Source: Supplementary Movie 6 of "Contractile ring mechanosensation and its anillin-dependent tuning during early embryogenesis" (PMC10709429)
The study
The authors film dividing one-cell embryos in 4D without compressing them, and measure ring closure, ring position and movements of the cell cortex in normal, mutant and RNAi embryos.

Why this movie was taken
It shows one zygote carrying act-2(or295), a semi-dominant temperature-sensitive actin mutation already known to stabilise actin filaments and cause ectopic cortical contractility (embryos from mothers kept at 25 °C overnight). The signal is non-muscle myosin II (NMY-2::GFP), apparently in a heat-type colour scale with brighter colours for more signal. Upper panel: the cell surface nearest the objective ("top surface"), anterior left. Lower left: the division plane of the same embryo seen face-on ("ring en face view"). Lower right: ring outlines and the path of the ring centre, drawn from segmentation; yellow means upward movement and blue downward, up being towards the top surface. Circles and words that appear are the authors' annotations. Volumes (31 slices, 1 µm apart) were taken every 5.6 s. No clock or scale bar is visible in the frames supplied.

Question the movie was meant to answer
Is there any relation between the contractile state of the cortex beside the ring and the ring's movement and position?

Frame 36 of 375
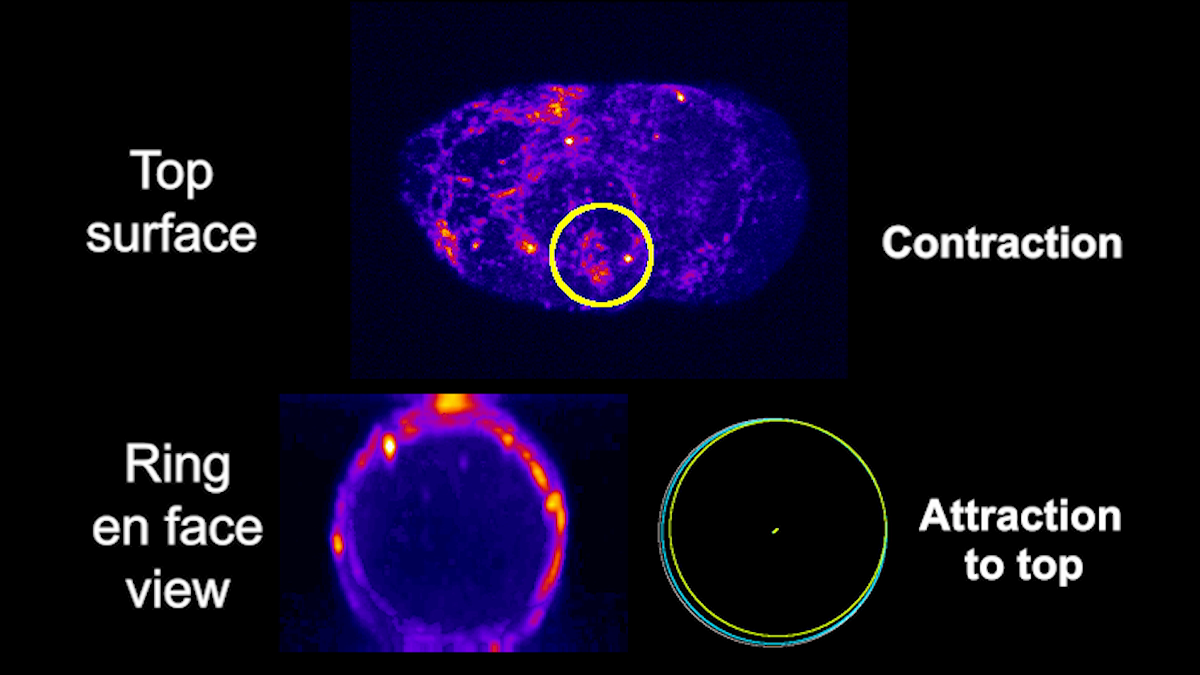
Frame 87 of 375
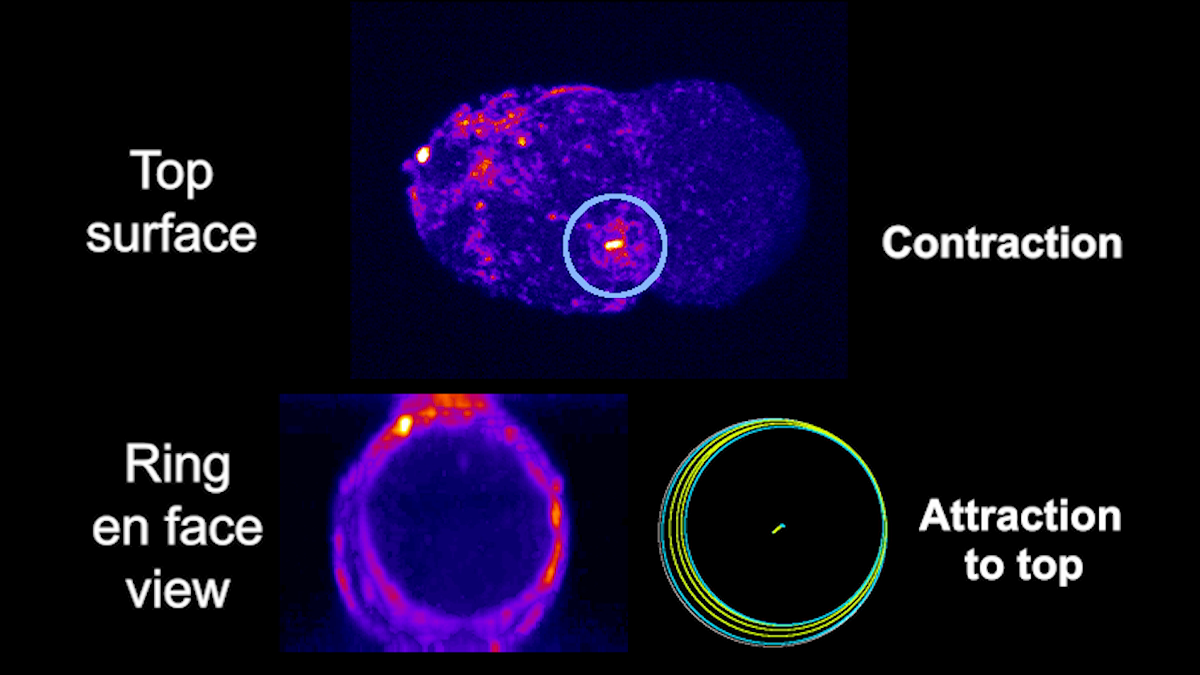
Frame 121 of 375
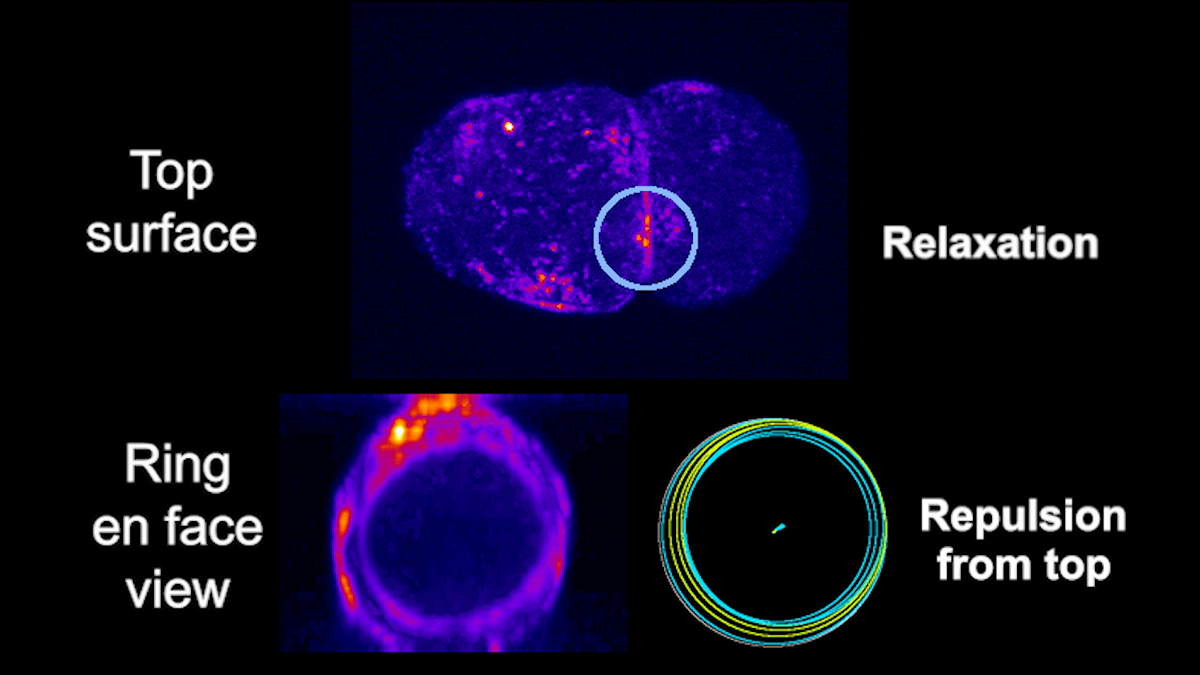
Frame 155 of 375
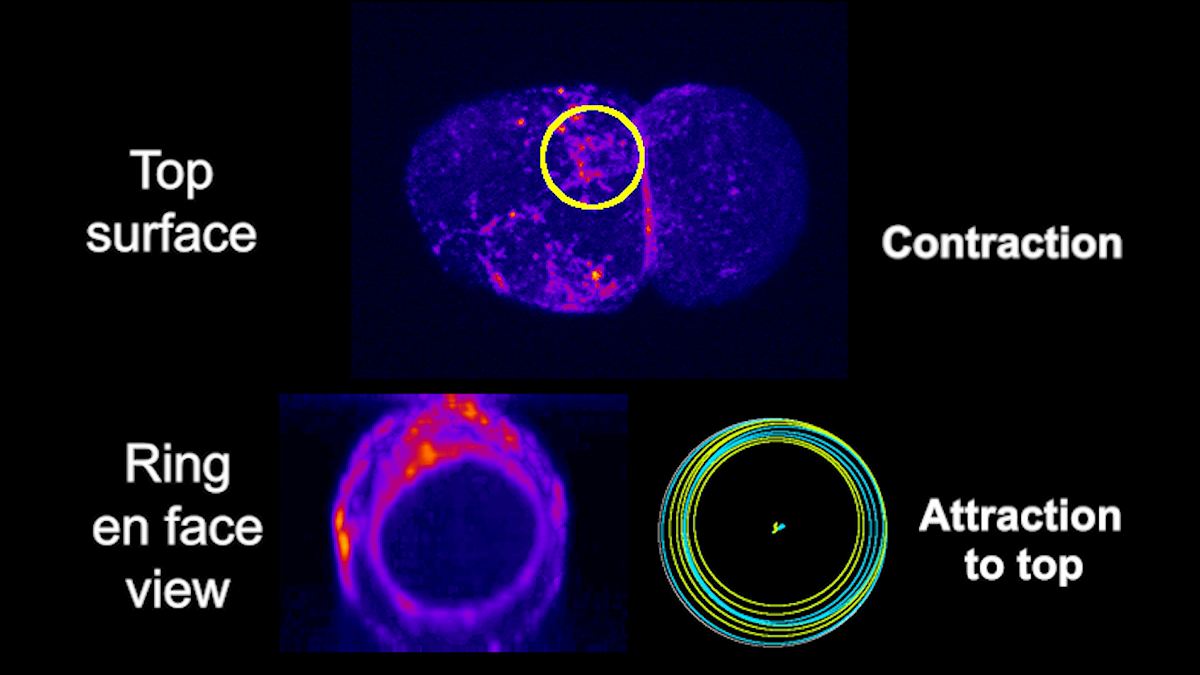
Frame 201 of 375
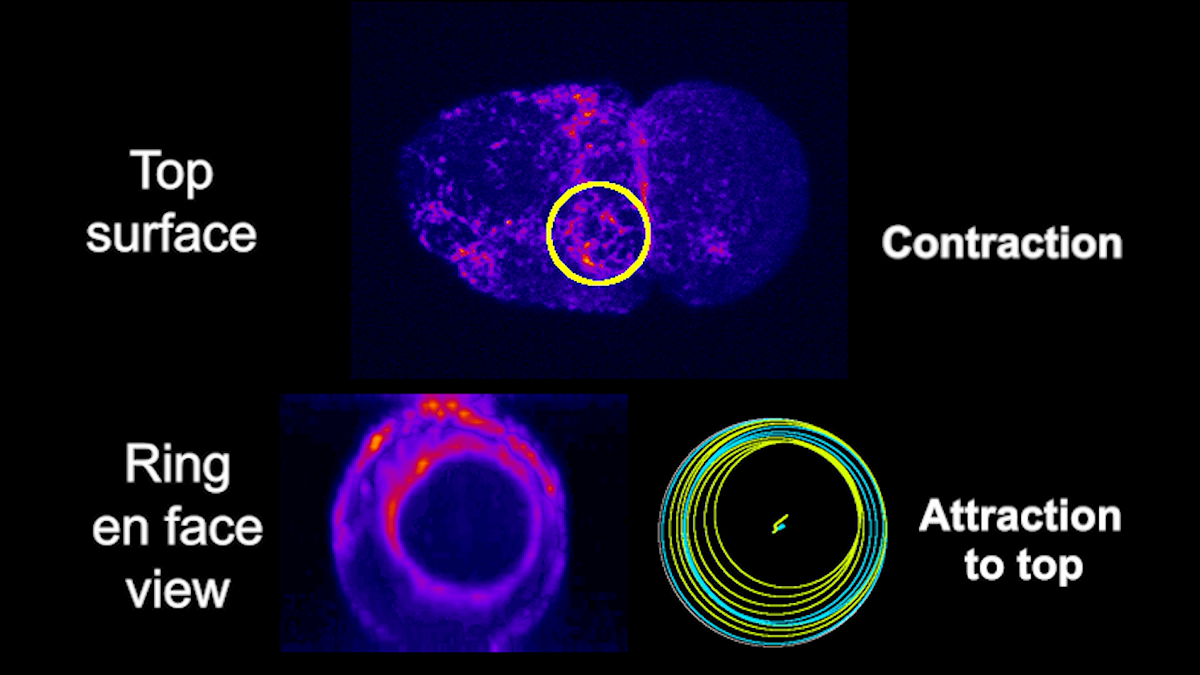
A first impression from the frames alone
Sideways, the ring moves away from the marked patch, and the flank under the patch closes faster. Seen: a bright NMY-2 punctum and later the compact focus can be matched between the surface and face-on views, placing patch 1 to the left of the ring's top face-on. Yet while it condenses the left and deep sides fold in and the top right stays held, so the centre goes up and to the right. Patch 3 starts on the same side and the ring again climbs up and right (about 174-226). Inference: holding by the marked patch predicts a sideways move towards it. Perhaps the contracting patch feeds cortex into the ring and speeds that flank, or the unmarked NMY-2-rich right shoulder (bright at 36-62) is the real anchor. The vertical-only attraction label would hide this.

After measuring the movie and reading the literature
Ring drifts sideways regardless of contracting patch side
In this single mutant embryo the closing ring drifted to the same side during four of four marked contractions, whichever side the patch was on, and the ring edge under the patch was held back in two of three measurable contractions, so the idea that a patch speeds up its own flank is not supported.

The test that a patch-specific claim needs came out against it: scoring ingression at the marked patch's angle over five contraction or relaxation windows, 9 of 24 rotations did as well as the true angle. Surface convergence and raw volumes could not be tested, and this is one embryo.

The first reader asked whether the ring of an act-2(or295) zygote moves sideways away from the marked contracting patch while the flank beneath it closes faster. The panels can be compared: surface bottom is face-on left, by a shared punctum and by strip profiles (19 of 22 volumes), and the outline is not mirrored.

The drift is real. The visible lumen moves right in 4 of 4 marked contractions, away from the patch in 3 of 4 and towards it for patch 2. It is simplest to say it goes one way whichever side the patch is on.

The flank claim mostly fails. Under patches 1 and 2 the edge barely advances (about 0 px against means of 9-14), while the left and deep sides fold in. Under patch 3 it advances faster than average (26-29 against 17-18 px), as the first reader proposed. Patch 1's edge surges on relaxation, more than 22-23 of 24 angles; patch 3's does not. So holding is seen in 2 of 3 contractions, and hold-then-release in 1 of 2 cycles.

The best reading is that this ring closes mainly from its left and deep side and advances little across a broad top and top-right sector during top contractions. That gives up-and-right motion without a sideways pull from the patch. It is not complete: the drift partly reverses on relaxation and the right side closes fastest after frame 240. The right shoulder is bright early and near the slowest angle, but brightness did not predict ingression. Cause is untested throughout. A control embryo also drifts one way, without the vertical reversals.

One caution: the drawn outlines are circles from mean radius and centroid, so they hide local shape, and at 206-257 they part from the lumen, once moving left and up while the lumen moves right and down.

The source paper states the near-edge rule and compensation elsewhere. Fig. 5 shows act-2 foci stalling and then flowing; Fig. 6d-e shows this embryo drifting right, with only the vertical axis measured. What remains new is a lateral detail in a single embryo, of low interest unless raw volumes extend it.

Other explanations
1. Patch-local hold (the paper's rule at single-angle resolution). FOR: patches 1 and 2 held, patch 1 released with 22-23 of 24 angles slower. AGAINST: patch 3 both phases; rotation test null. About 0.2.
2. Patch feeds the ring and speeds its flank (first reader). FOR: patch 3, 26-29 against mean 17-18, with bright left-top ring mass; ring moves away from the patch in 3 of 4. AGAINST: patches 1 and 2 among the slowest angles. About 0.1 as a general rule; open for patch 3 alone.
3. Right shoulder as the anchor (first reader). FOR: shell bright at 45-60 deg, frames 19-70 (109-181), slowest angle 60-75 deg. AGAINST: dim by 104-121, and brightness does not predict ingression; the patch 1 angle is held too. About 0.15.
4. Mirrored panels: rejected.
5. Whole-cell drift: unlikely, midline 447-452 px in volumes 0-10 by a crude measure (some later fits failed).
6. Segmentation artefact: accounts for the outline's 206-257 path, not the lumen's rightward drift. About 0.05 for the whole finding.

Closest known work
Nearest: PMC10709429 (source, opened). Same embryo and same idea (contracting cortex delays the near edge; others compensate). Left as new: lateral and angle-by-angle measurement, and the finding that drift does not follow the patch's side, in 1 embryo.
PMC6063732 (opened, passages): asymmetric closure in normal zygotes, direction biased by compression; laser cuts of cortex do not speed closure. No act-2 patches in the passages read.
PMC12013513 (opened, passages): ring-directed flow earlier and stronger at the leading edge; anillin mechanism, not local patches.
PMC6803361 (not opened; search abstract): flow polarisation under load.

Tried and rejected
Handedness tests with wrong embryo bounds or a mask that removed bright puncta, redone in a check. First lumen contour was pulled by puncta and caught an outer left band at frame 138; replaced by masks at three thresholds and rechecked with a window ending at frame 121. Drawn circles rejected for angle work. Shell NMY-2 against ingression: null. Patch-angle rotation test: null, 9 of 24, so my first reading, a patch-local hold and release, was withdrawn as a general claim. Patch 4 lumen is too small for angles. Colours are display-scaled and puncta saturate, so intensity across volumes is not used.

